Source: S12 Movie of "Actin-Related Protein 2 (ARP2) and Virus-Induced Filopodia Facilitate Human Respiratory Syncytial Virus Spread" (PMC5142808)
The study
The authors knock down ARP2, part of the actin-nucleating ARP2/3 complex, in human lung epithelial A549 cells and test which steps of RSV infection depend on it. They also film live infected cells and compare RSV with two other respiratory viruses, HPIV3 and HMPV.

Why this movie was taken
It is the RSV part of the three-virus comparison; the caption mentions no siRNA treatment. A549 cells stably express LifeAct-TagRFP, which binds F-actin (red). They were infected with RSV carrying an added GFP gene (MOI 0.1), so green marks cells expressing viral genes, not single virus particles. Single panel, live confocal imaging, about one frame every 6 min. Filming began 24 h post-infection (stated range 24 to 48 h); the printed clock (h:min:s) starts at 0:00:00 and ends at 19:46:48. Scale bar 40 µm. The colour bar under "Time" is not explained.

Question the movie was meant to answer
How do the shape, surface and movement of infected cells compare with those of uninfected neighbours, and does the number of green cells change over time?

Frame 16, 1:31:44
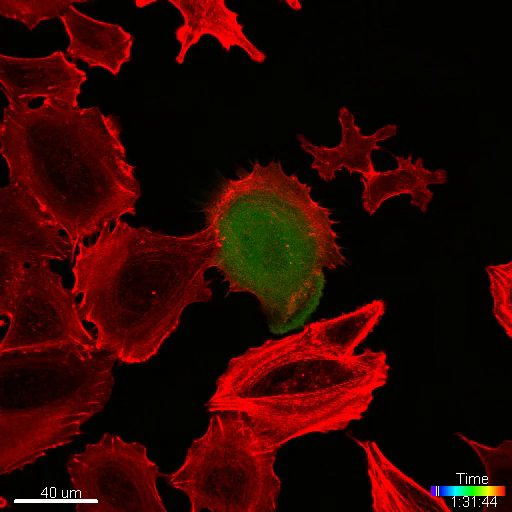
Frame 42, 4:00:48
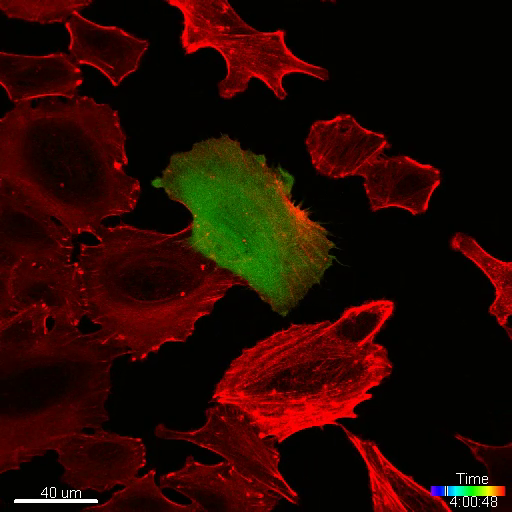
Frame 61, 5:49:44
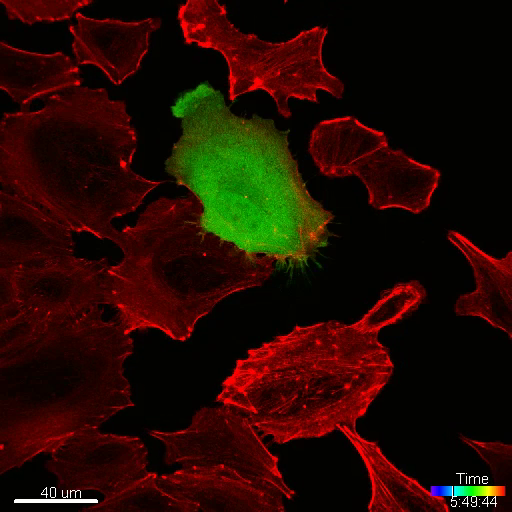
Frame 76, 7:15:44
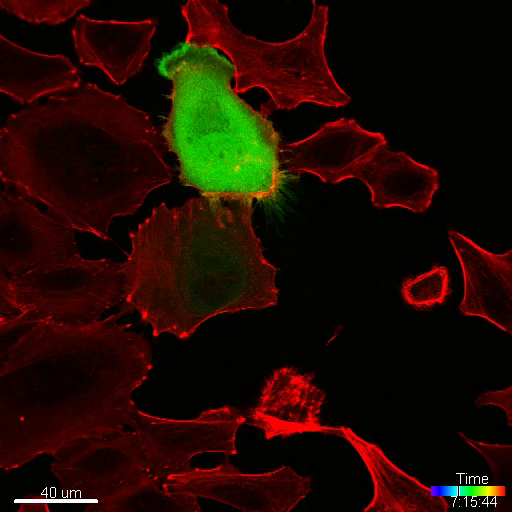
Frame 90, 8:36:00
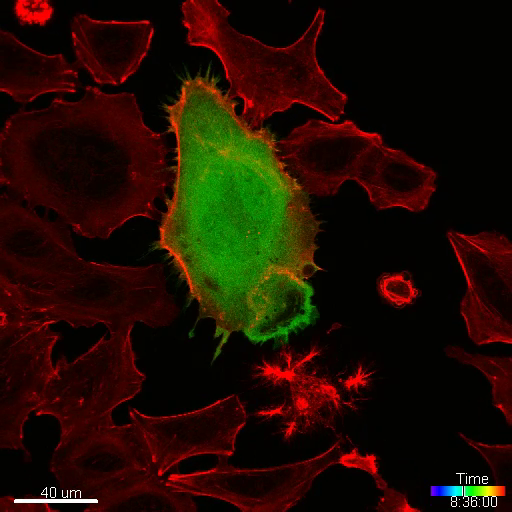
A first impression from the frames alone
Presumed sister cells differ in viral expression, which favours infection after division over inoculum infection. Seen: one GFP-negative cell shrinks (frame 12), is replaced by two small many-armed cells (frame 16), and the pair respreads side by side (frames 24-36). The member touching the syncytium gains GFP smoothly from about frame 120 to the end, while the other stays negative although it was at first equally visible. Inference: virus already replicating in the mother would probably have entered both daughters, so a one-sided onset about 10 h after division fits local transmission from the syncytium better than late expression from inoculum. The notes left these two options open without using the lineage. Unequal inheritance of a few viral complexes remains possible, and the division itself is inferred.

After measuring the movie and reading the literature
One of two sister cells turns virus-positive
A cell beside a virus-infected cell divided, and about ten hours later only one of its two daughters began to show a viral marker, although the infected cell had touched the mother and both daughters; this was seen in one pair only.

What cannot be tested comes first: the movie shows neither virus particles nor entry, and there is one sister pair of the relevant kind. It cannot establish when or from where the positive daughter was infected.

The observation itself holds. A GFP-negative cell beside the infected cell retracts, rounds, cleaves and gives two daughters within a few frames, so the sister relation is directly visible. The left daughter stays near background until about frame 119, then rises smoothly to about 98 grey levels. Its sister stays at background. Light from the bright syncytium is not the main cause: from 6 um inward the signal is nearly even, and the right daughter is dark at equal distance. Nor does onset resemble cell fusion, which fills another neighbour within one or two frames. Weak edge gradients and a late step remain, so exact onset and the last frames are less certain.

The argument from lineage is weaker than proposed. It assumes that virus in the mother would reach both daughters. In the HPIV3 movie 2 of 2 green mothers did give equally green daughters, but that is another virus and those mothers already expressed GFP. Here the mother had none visible, and one or a few genomes could pass to one daughter. The infected cell also touched and bridged the mother in the hour before division, so local transfer could precede mitosis. The washed one-hour inoculum and an onset about 35 h later argue against original inoculum more directly than the lineage does.

The contact argument must be corrected. The partner was touched near frame 23 and lay along the infected cell for much of frames 120-180. The upper neighbour touched it for nearly 13 h without clear GFP. Only 1 of 3 measured neighbours in contact without fusing turned green. An isolated cell in the HPIV3 movie became green without visible contact. Against that, the left daughter had the earlier broad contact, and the partner's lasting contact left only about 8 h for GFP to appear.

The most likely account, at about 60%, is ordinary local RSV spread after division with chance differences between neighbours. The paper already reads this movie as spread to uninfected neighbours; the sister detail is what remains. It shows that, in this pair, shared ancestry did not bring equal infection. A decisive test would score many GFP-negative mothers, dividing beside and away from green cells, with fusion-blocking antibody added after the inoculum.

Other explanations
1. Local virus entered the mother just before mitosis and only one daughter inherited it; about 15%. For: the infected cell abuts and bridges the mother at frames 1-10. Against: nothing shows virus inside. Lineage does not exclude it.
2. Free virus from medium or another cell reached the left sister; about 12%. For: contact-free onset in S13. Not separable here.
3. Slow inoculum infection with a not-yet-replicating genome inherited by one daughter; about 10%. For: same one-sided outcome expected. Against: GFP would begin about 35 h after inoculation.
4. Slow leak through a small pore; about 2%. Against: near-flat profile, steady growth, other fusion complete in 1-2 frames. For: small edge gradients and a late step.
5. Lineage error or optical bleed; about 1%.

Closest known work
Nearest paper opened: PMC5142808, the source. Same virus and cells, claims spread to neighbours from this movie. Left as new: one sister pair with one-sided GFP and its timing.
PMC12428937 (filovirus nucleocapsid exchange between connected cells): word-searched inside, no mention of mitosis, daughter, division or cytokinesis.
Not opened, abstract or opening only: PMC5040343 and PMC10653870 (HMPV direct spread and inclusion-body transfer), PMC6023113 (review of direct spread); PMC10627821 (EMCV cell-to-cell differences).
Searches on viral inheritance by daughters found no RSV sister-pair study; the tool covers titles and abstracts only.

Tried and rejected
Optical bleed as the main cause: rejected. Bulk fusion as the cause of onset: rejected by contrast with frames 75-77. Mistaken lineage: rejected. 'Only the positive sister touches the infected cell': rejected. Watershed contact measure: unreliable, both cells often lost. A rounding green cell in S10 looked like a mitosis but was a multinucleate cell dying.

